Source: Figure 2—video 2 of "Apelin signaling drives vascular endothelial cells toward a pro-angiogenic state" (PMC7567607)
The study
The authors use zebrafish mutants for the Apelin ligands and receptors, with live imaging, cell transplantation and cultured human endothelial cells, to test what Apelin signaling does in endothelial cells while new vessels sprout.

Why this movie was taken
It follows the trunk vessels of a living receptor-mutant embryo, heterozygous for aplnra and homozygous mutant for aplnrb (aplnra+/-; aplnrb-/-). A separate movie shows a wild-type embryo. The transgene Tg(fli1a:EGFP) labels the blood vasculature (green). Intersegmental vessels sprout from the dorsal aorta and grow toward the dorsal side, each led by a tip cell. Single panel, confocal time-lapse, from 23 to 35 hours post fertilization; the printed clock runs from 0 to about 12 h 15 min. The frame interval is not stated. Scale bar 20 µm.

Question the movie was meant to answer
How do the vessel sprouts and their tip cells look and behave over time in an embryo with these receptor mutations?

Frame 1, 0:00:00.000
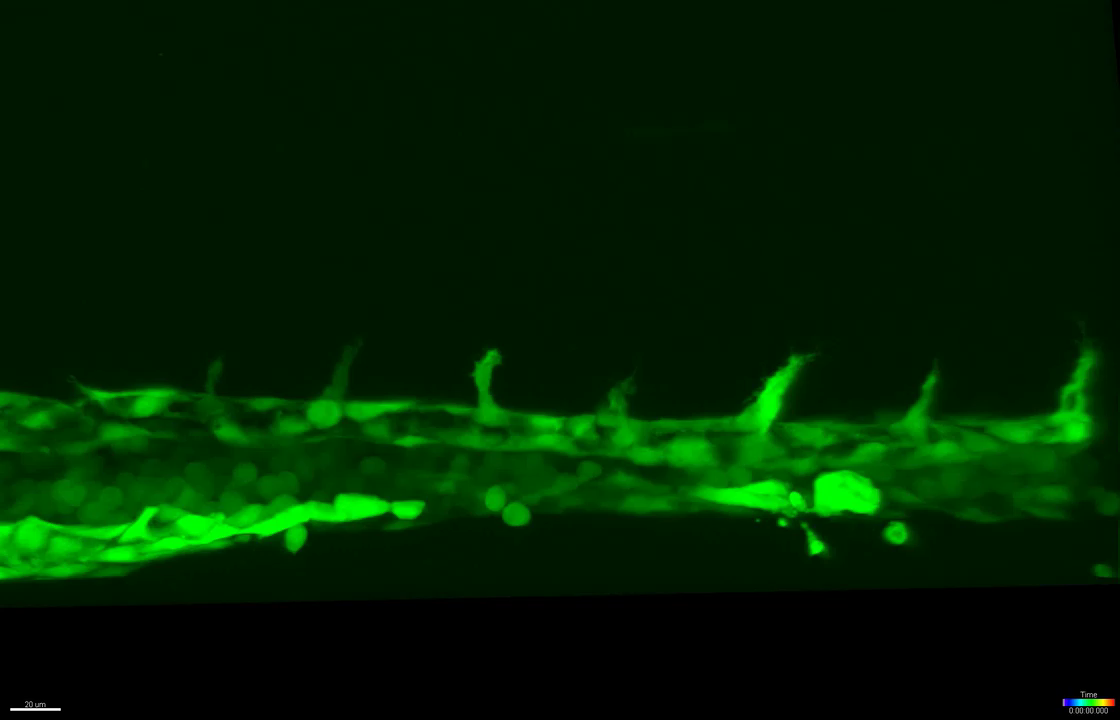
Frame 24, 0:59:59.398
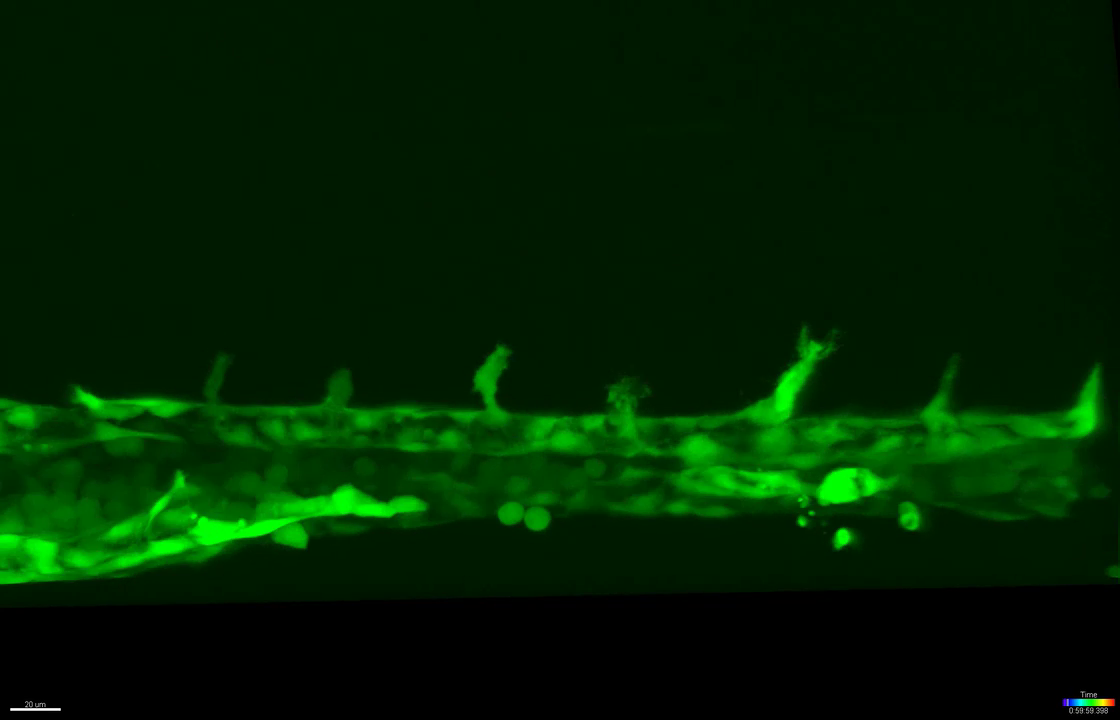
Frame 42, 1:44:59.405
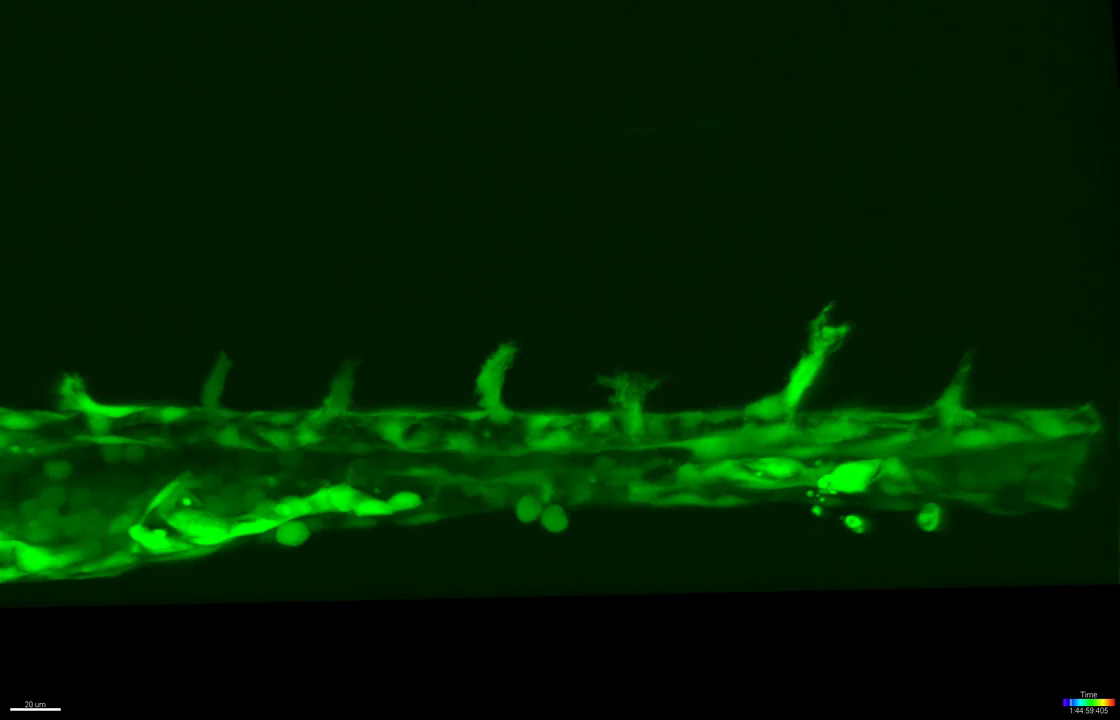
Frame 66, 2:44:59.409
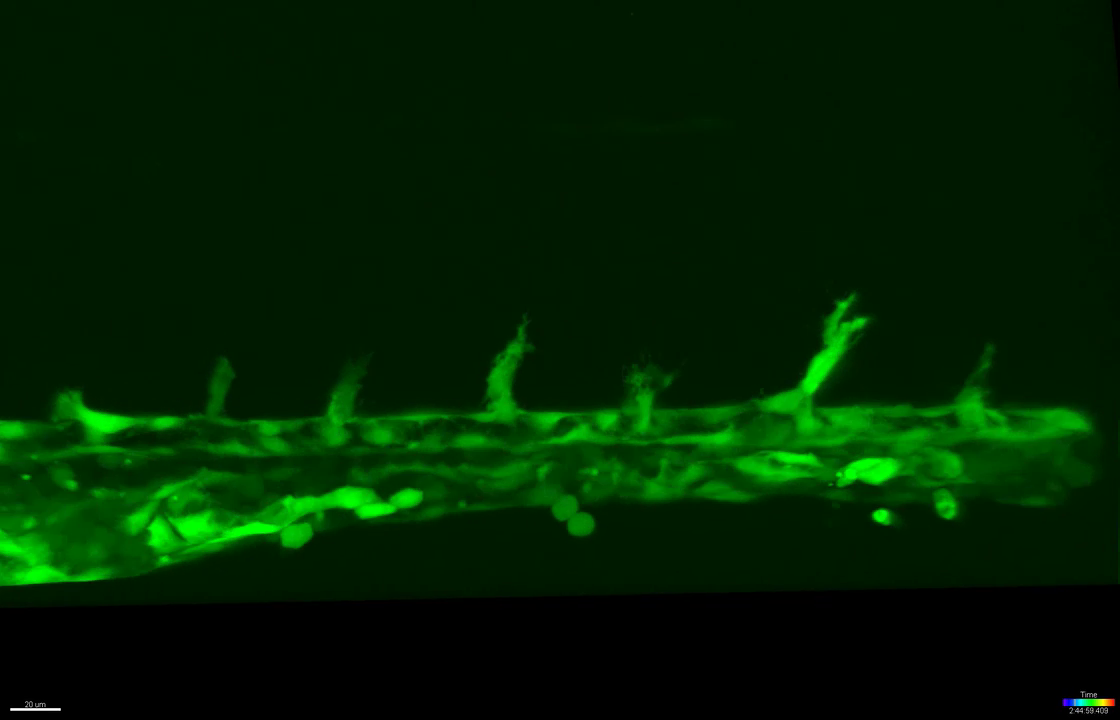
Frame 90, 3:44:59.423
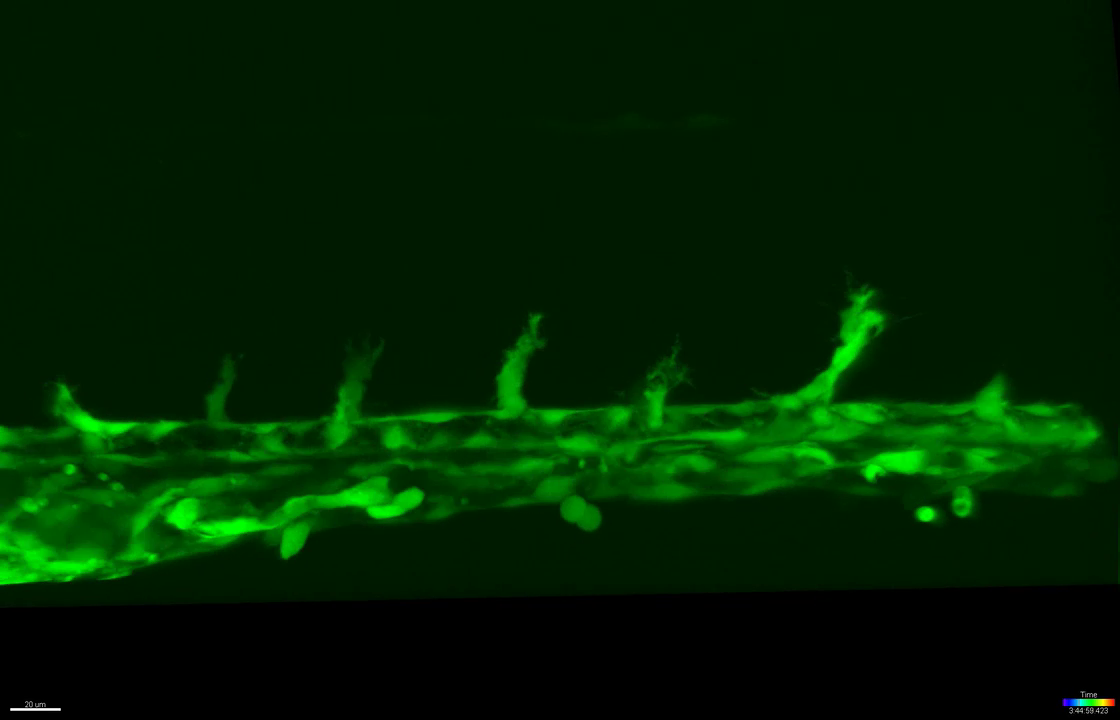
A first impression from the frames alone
Tip cells keep making filopodia and forked protrusions but rarely turn them into dorsal advance. Seen: filopodia-bearing tips are present throughout, with forks, T shapes, prongs and sideways arms that form and collapse. The longest sprout gains only about 36 µm in 12 h and no sprout joins a neighbour. Established: later aplnrb work reports slow tip cells that do not elongate behind a dominant dorsal filopodium. Inference: the weak step is stabilizing or gaining traction on a dorsal protrusion, not initiation or filopodium formation. The sprouts were already short at the first frame, so part of the delay arose before recording. This is one embryo.

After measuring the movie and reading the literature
Mutant vessel tips keep filopodia but climb slowly
In one zebrafish embryo lacking an Apelin receptor, growing vessel tips still made short finger-like and forked protrusions and crept upward, but the one sprout that reached the height where normal vessels speed up did not do so, which fits a defect already described in later work.

Two limits come first: there is one embryo per genotype, and the mutant movie holds 50 independent time points 15 min apart, so the yield of single filopodia, which the claim needs, cannot be measured.

Trunk vessels in zebrafish sprout from the aorta, climb past the horizontal myoseptum and join at the roof. The first reader saw that sprouts in an aplnra+/-; aplnrb-/- embryo keep making filopodia and forks but rarely turn them into upward movement, and inferred that stabilizing a protrusion, rather than making it, is the weak step.

The protrusions are real. Thin ones occur in 6 of 6 mutant sprouts, though 2 of 6 have few; forks, T shapes or side arms occur in 4 of 6. The source legends say mutants 'fail to form filopodia', which is too strong; the paper's own panel marks three.

'Rarely advance' is not supported. All 6 sprouts rose 23-36 µm in 12 h, and 5 of 6 lost no more than 5 µm of body height at any of three settings. In two sprouts forks came before growth: one T resolved into a dorsal prong and climbed, and the longest sprout rose quickly while forked. That is sequence, not cause.

In wild type, 3 sprouts between 45 and 62 µm above the aorta moved at 1.3-2.9 µm/h; 4 mutant sprouts moved at 0.8-3.4. Above 62 µm, 4 of 4 wild-type sprouts moved at 10-20 µm/h, visibly thickening long thin protrusions. Only 1 of 6 mutant sprouts reached that height, near the end, and did not speed up. Against a filopodium shortage, counts overlap in the matched band, and lower down three mutant sprouts had more than the single wild-type sprout available. Mean lengths overlap too; only the single longest differs clearly at the main threshold (22 against 12 µm). Mutant sprouts also began shorter, so a general delay remains possible.

The explanation is already in print. PMC11225789 reports in aplnrb mutants filopodia about half as long, none above 20 µm, no dominant filopodium or elongation at the myoseptum, and late protrusions that retract with myosin enrichment. That supports the reader's retraction idea and contradicts intact filopodium formation. This movie tests neither traction nor myosin.

What is left is a height-matched comparison in two embryos, with low odds as a separate finding because the same paper reports slower migration earlier. Next test: height-matched speed in many siblings at 2-min sampling.

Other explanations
1) First reader's: filopodium formation intact, only stabilization or traction fails. About 10% in this pure form. For: protrusions in 6 of 6 sprouts, filopodium counts overlap WT at matched height; retraction is published. Against: published filopodia are about half as long; 2 of 6 mutant sprouts are filopodia-poor; no excess body retraction measured here.
2) General delay, younger or damaged embryo: about 20%. For: mutant sprouts start at 6-29 µm against WT 35-66 µm at nominal 23 hpf, and speeds overlap at matched height. Against: stalled sprouts persist at 54 hpf in double-receptor mutants, a stronger genotype.
3) Fewer endothelial cells: contributory, not separable here; the paper reports 4 rather than 5 ISV cells at 30 hpf.
4) Polarity defect: unlikely; none found in print at 24 hpf.
5) Codec or display artefact: under 3%; background SD at or below 1 grey level in clean fields, structures persist across independent time points, overlay agrees by eye.

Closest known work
PMC11225789 (Sci Adv 2024; relevant passages opened) is nearest. Same: aplnrb mutant tip cells slower, shorter filopodia, no dominant filopodium or elongation at the myoseptum, late protrusions that retract. It already did membrane and actin imaging, filopodium angle and length, and retraction counts. Differs: genotype here is also aplnra+/-; EGFP is cytoplasmic; I compare speed at matched height. Left as new: only that comparison, in one embryo per genotype.
PMC7567607 (source, opened): same embryo; slow elongation, blunt tips.
PMC8412281 (Sema3fb; abstract opening only, not opened): stunted wide sprouts, other gene.
Phng et al. 2013 (not opened; as cited by the source): blocking filopodia shortens ISV sprouts.

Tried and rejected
Whole-field height kymograph: fails in WT after fusion and in dim mutant sprouts. Unfiltered body retraction of 7-34 µm per mutant sprout: not accepted as collapse, because WT gives 20-51 µm by the same measure and it falls to 0-7 µm after filtering; the filter could also hide true brief retractions. Strictest threshold: m2 (36 µm) and w4 (27 µm) drop out. Fusion inflating WT speed: tested by cutting at neighbour contact; speeds stay 10-20 µm/h, and the rise is visible by eye, but the contact flag never fired for w1 and w3 although late frames crowd the roof. Filopodium detection at three thresholds: counts overlap, length gap inconsistent; faint filopodia are undercounted. At 30-45 µm three mutant sprouts (m1, m3, m5) show more filopodia than the one WT sprout at every threshold, which goes against 'fewer filopodia' in the mutant. Lifetime, angle and displacement per protrusion: not run; sampling too coarse or not measured.

